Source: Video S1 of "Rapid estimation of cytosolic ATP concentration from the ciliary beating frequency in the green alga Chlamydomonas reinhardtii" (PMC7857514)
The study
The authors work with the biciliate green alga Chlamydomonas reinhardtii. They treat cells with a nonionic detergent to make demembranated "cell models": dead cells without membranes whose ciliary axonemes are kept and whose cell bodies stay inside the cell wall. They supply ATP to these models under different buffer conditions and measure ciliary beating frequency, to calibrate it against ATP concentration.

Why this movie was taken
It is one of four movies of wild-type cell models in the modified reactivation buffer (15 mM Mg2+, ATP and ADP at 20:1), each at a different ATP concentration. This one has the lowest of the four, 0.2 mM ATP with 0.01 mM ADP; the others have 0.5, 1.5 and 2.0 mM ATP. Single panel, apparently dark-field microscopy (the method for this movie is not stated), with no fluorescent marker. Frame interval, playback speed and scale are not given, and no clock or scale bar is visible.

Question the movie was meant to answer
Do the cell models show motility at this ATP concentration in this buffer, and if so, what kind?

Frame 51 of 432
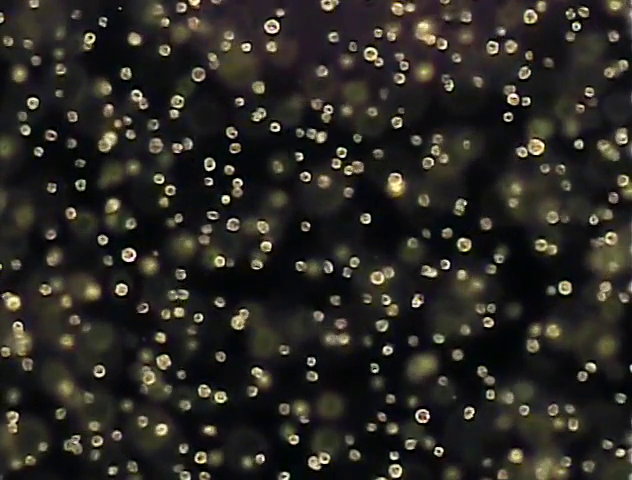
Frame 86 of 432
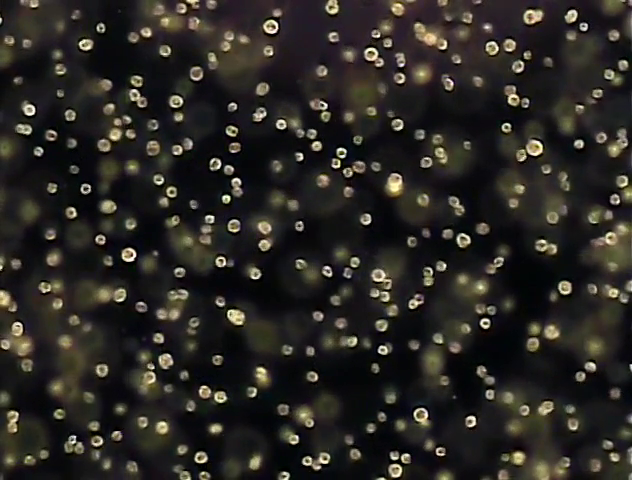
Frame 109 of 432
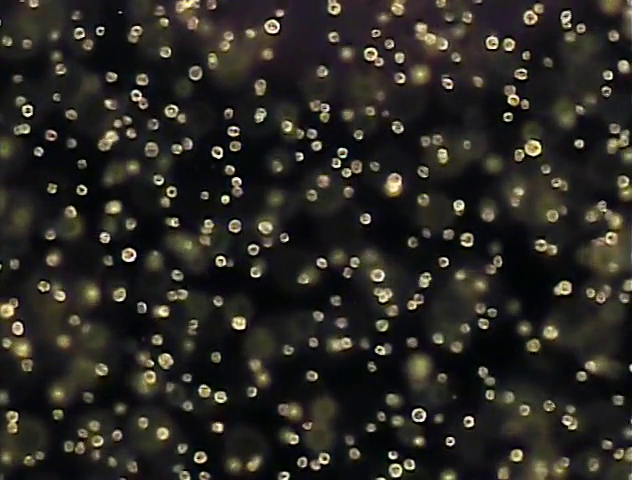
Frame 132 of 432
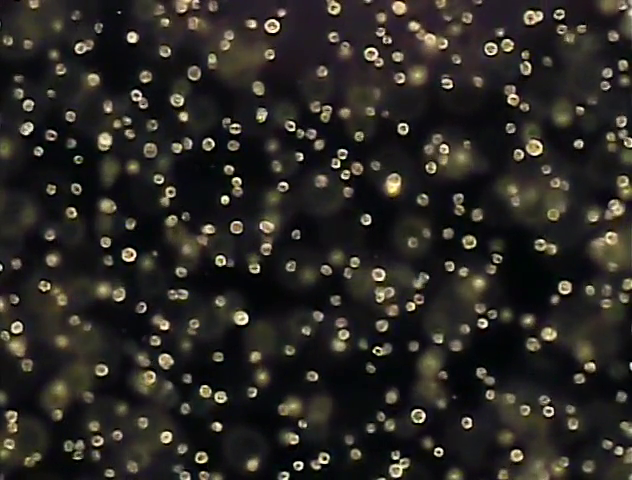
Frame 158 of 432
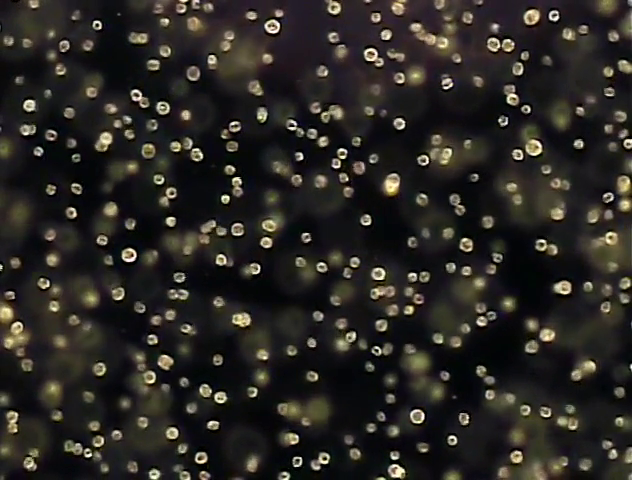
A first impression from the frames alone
Some apparently immobile models show interlace combing, so they may be vibrating in place. In frame 323 two bodies with jagged, row-split edges sit at the same positions in 321 and 333, and both appear combed again in 432. In frame 37 a small fixed body also looks split. Combing needs displacement between the two video fields, so a body with no net movement that combs may be oscillating within a frame. The larger fixed ring beside them looks clean. Living Chlamydomonas bodies are known to rock forward and back with each stroke. The inference is that some 'immobile' models are beating while stuck, and that the video fields hold hidden information on rapid motion. This differs from Note 20, which treated combing only as a result of travel.

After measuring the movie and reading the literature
One 'still' cell model vibrates in place
Striped edges hinting at rapid motion are reliable only in the movie's last frame, but 1 of 130 bodies that stay put clearly quivers in rhythm throughout, as it would if its cilia were still beating; the cause is untested and the source paper already uses such body vibration to measure beating.

The tests that would settle this, high-speed imaging of stuck models and an ATP-free control, cannot be run here, and the claim did not repeat in the other movies. What follows is narrow.

A cell model is dead, but given ATP its axonemes beat, and each stroke rocks the body. A model stuck to the glass could quiver without travelling. The first reader suspected this from 'combed' edges on bodies holding position.

The combing is mostly a property of the file. Only the last frame carries two clearly different fields, here and in the three other movies opened. In frame 323, 3 of 83 fixed and 3 of 143 moving bodies comb strongly, no more than in neighbouring frames. Frame 323 therefore says little about motion.

In frame 432 known swimmers split by 1-2 px. Most fixed bodies are clean (median horizontal offset 0.04 px), but 22% of 83 comb to some degree. The clearest usable case, (570,408), splits by about 1 px while staying put. Independently, its position oscillates at 0.255 cycles per frame for the whole movie. None of 20,000 surrogates matches it (corrected p 0.024), it is not locked to the encoder, and the neighbouring body and background lack it. This is 1 of 130 fixed bodies; one more, (466,328), is marginal. Sensitivity was adequate: 0.1 px sinusoids were recovered in 12 of 12 quiet bodies.

Several measurements speak against wide beating among stuck models. In the other three movies 0 of 341 fixed bodies exceed the surrogate maximum. Fast jitter and combing correlate in this movie (rho 0.37, n=130) but in none of the others. Pooled spectra show no alias at the frequencies expected from the paper's CBF. Most combed fixed bodies have no rhythm and may simply be jostled or overlapped.

That beating drives (570,408) is inferred. At an assumed 30 fps its line is 7.7 Hz, an alias of about 22 or 38 Hz, near the CBF at 0.2 mM (20 Hz) or 0.5 mM (39 Hz). The dose itself is uncertain: file labels look shifted by one, and mover speeds rise in file order with this file second, so it may be Video S2, 0.5 mM.

Biologically this is ordinary. The paper's own frequency read-out is cell-body vibration in dark field, and live cells vibrating in place have been analysed by FFT (PMC10972011). What remains is one stuck model that probably still beats.

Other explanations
1. Encoder or deinterlacer residue: best account of frames 37 and 323 (about 0.75). For: equal rates in fixed and moving bodies at 323, file-wide quality rhythm. Against for (570,408): line is off 0.25, survives removing the frame-mod-4 mean, absent next to it.
2. Moving neighbours overlapping a fixed body: explains cases such as (480,309) in frame 432. Against as a general cause: crowding index does not track combing (rho 0.07, p 0.41). Perhaps 0.3 of cases, a guess.
3. Passive jostling, flow or Brownian motion: fits broadband jitter such as (87,333), 0.6-1.1 px frame to frame. Against for (570,408): narrow line lasting the whole movie. About 0.5 for the non-rhythmic combed bodies.
4. Slow rotation or wobble of a tethered model: seen in (510,397), 0.078 cycles/frame, peak ratio about 90-130 in three windows. Too slow to comb; its frame-432 ratio is 1.6. It could alternatively be an alias; not tested.
5. Entrainment of (570,408) by a beating body touching it: not excluded, as a body lies directly below, though that body shows no such line. About 0.15.
6. Stage or camera vibration: excluded by clean fixed bodies in the same frames.

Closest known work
PMC7857514 (source, opened by passages): same phenomenon, body vibration of reactivated models used as CBF read-out; a population signal by photodetector, not single stuck bodies in video.
PMC10972011 (opened by passages; nearest outside paper): live Chlamydomonas, FFT of body-centre oscillation, 44-61 Hz at room temperature and 5-18 Hz cold; many cold cells 'vibrating in place'; notes that 30 fps is below the beat frequency and that flagella adhering to the cover glass give stationary cells. Differs: live cells, high-speed camera.
PMC9178357 (abstract only): frame-rate needs for CBF video. PMC12053360 (abstract only): rotation of uni1 cells and demembranated models.
Left as new: only that one stuck demembranated model can be picked out in this compressed video.

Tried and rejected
Alias test across movies: no line at predicted aliases. Same-peak-in-both-halves count: 25 against 20.2 expected in this movie, and 12/7.2, 23/20.3, 23/18.4 in the others, so mostly chance. Jitter-combing correlation: in this movie only, fails in 3 of 3 others. (390,398) and (334,299), kept as candidates at first, fail 20,000-surrogate tests; mmc1 (358,201) and (38,244) stay below the surrogate maximum. Peaks at 0.14-0.19 in mmc3/mmc4 rejected as slow-motion leakage. Odd/even offsets over all frames were not pursued, because the fields look merged except in the last frame. A check returned nothing and was rerun.

